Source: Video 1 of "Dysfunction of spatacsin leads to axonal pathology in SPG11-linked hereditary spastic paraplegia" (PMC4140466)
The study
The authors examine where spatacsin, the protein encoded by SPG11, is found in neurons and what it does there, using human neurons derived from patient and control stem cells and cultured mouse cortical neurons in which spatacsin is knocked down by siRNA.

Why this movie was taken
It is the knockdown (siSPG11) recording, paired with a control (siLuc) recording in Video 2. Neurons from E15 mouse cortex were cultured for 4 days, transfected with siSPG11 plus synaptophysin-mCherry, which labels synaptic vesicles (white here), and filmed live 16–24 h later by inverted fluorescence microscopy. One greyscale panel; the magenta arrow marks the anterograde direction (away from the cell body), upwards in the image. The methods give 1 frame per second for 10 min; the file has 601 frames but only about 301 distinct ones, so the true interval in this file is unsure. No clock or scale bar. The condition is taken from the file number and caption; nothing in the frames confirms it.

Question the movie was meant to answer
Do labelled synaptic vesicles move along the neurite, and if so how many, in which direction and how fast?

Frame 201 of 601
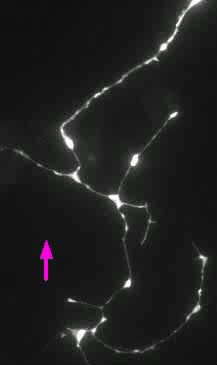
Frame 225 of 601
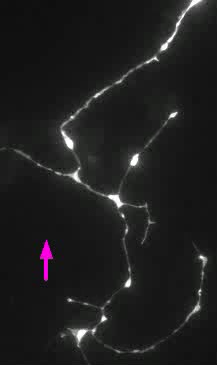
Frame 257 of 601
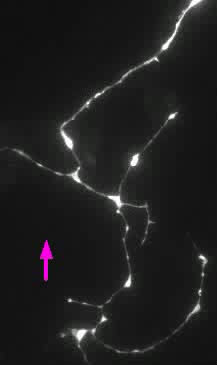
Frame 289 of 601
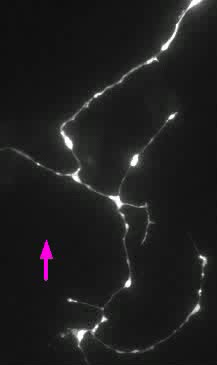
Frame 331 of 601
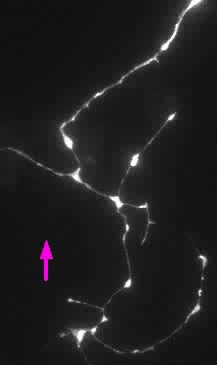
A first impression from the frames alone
Distal long-range traffic appears to be fed by a local store rather than by cargo arriving from the cell body. Seen: carriers leave the swelling before the bend around 201-225 and 322-375, and later long outward moves follow. The bright neck joining this swelling to the bend is conspicuous early and much dimmer after about 395, leaving a more compact swelling. Over much of the same period no puncta enter the main thin neurite on the cell-body side. Inference: distal delivery may be redistribution of an en passant pool, so a normal count of moving vesicles far out could coexist with poor supply from the soma. That matters for interpreting a transport assay at one site.

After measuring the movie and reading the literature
Vesicle packets leave a store beside a swelling
In one mouse neurite, three labelled vesicle packets left a small cluster beside a swelling while only one was seen to arrive from the other side; parked vesicle pools are already known to do this, and the paper's own figure indicates that the recording is probably a control and not the knockdown.

The origin of the packets cannot be tested in this movie: that would need a tagged pool. The label balance, the best available substitute, is weak.

The first reader saw packets leave a swelling before a bend and suggested that distal traffic came from this local store and not from the cell body. The departures are real: three tracks leave the neck, at about frames 210, 325 and 343. One punctum enters the swelling, at 107-111, and none from 201 onwards. Added test bumps of that brightness would be found 99% of the time, but much dimmer ones mostly missed.

The neck lost 27%, against 8% for the whole tree and 17% for an unsaturated branch; the thin segment below lost 30%. At the second release the neck lost 2215 units while the shaft beyond gained 2182. The first release does not balance. Such changes are common here: 29 of 49 segments show a larger relative drop, and 5 of 41 control pairs an equal drop and gain. The swelling itself is clipped, so its depletion is unknown.

The wider claim is too strong. Puncta cross the thin lower neurite until about frame 315, and of six outward runs read after frame 180, three start elsewhere. A chain of pausing sites from which cargo restarts is the simplest reading, in one neurite over ten minutes. Stop-and-go passage of dim cargo remains possible.

The more consequential result is identity. The Fig. 7B kymograph labelled siLuc is this recording: six stationary lines align within 7 px of 1202, and four events fall at matching times. Video 2, captioned siLuc, matches the siSPG11 kymograph, including a passing haze. Fig. 7C agrees with the figure's labels, so the video files or captions are probably swapped. This movie is then most likely a control and says nothing about supply after spatacsin loss. Video 2 shows no comparable departures.

The arrow agrees with Fig. 7B, but the cell body is outside the crop and label is heaviest at the supposed distal end, so direction remains a caution.

The paper draws these tracks but I found no account of a local store. Packet redistribution between en passant pools is described in developing cortical axons (PMC3512030), and repeated pausing of vesicle precursors in PMC3103415. What remains is one further example, so interest is low.

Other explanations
1. Through-traffic with a stop: carriers enter, wait and leave. For: 1 arrival before the first release; clipping hides label inside the swelling; dim arrivals would be missed (11% power at 300). Against: 0 bright arrivals in 201-601 while 3 depart; net neck loss. 0.25 for this window; over hours very likely.
2. Bleaching, focus or reshaping of the neck. For: unsaturated regions fall 17-30%; 29 of 49 segments show larger drops at some time, though most lie on visible cargo tracks. Against: the step coincides with departing tracks. As the whole account of the neck loss, 0.1; it cannot explain the tracks.
3. Refill from the far side: a punctum moves inward from s~300 at ~140-165, and the neck rises from 14530 to 16313 at 161-181. Against: whole-path sums also rise then, so part may be compression refresh. 0.35 as a contribution.
4. Arrow direction wrong, so 'outward' is towards the cell body. For: label per length rises from 114-186 in thin lower segments to 816-992 at the top right. Against: the arrow agrees with Fig. 7B p-d, and Methods put cell bodies in the camera field, outside this crop. 0.2, unsettled.
5. Knockdown effect: contradicted by the Fig. 7B match. 0.05.

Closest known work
Nearest: PMC3512030 (opened at passages). Developing cortical GABAergic axons with synaptophysin-GFP: signal moves as discrete packets, boutons split, neighbouring sites change reciprocally over tens of minutes, and it cites earlier work on vesicles leaving and joining nearby terminals. Same: local redistribution between en passant pools. Differs: cell type, organotypic slice, slower sampling. Left as new: only one more example, in a cultured cortical neurite at 1-2 s.
PMC3103415 (opened at passages): synaptic vesicle protein transport vesicles pause repeatedly at given sites before synapse formation. Same: parked cargo that restarts. Differs: not about a swelling emptying.
PMC7578807, PMC6861006, PMC3362565 (abstracts only): vesicle pooling across synapses, axonal super-pool, exchange between boutons.
PMC4140466 (source, opened): the same recording as a kymograph, without this reading.

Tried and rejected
Depletion of the swelling body: unusable, clipped at 255. Neck-to-bend label balance as proof: rejected after a control, since 5 of 41 other segment pairs show a change as large and 29 of 49 segments a larger relative drop; that control includes segments with their own moving cargo, so it shows the balance is not distinctive, not that the release is false. Detection between junctions: power too low for dim puncta. Lower-right arc as the proximal third of Fig. 7B: its kymograph does not match, so the authors' proximal end lies outside the crop. Cell body at top right: left open.

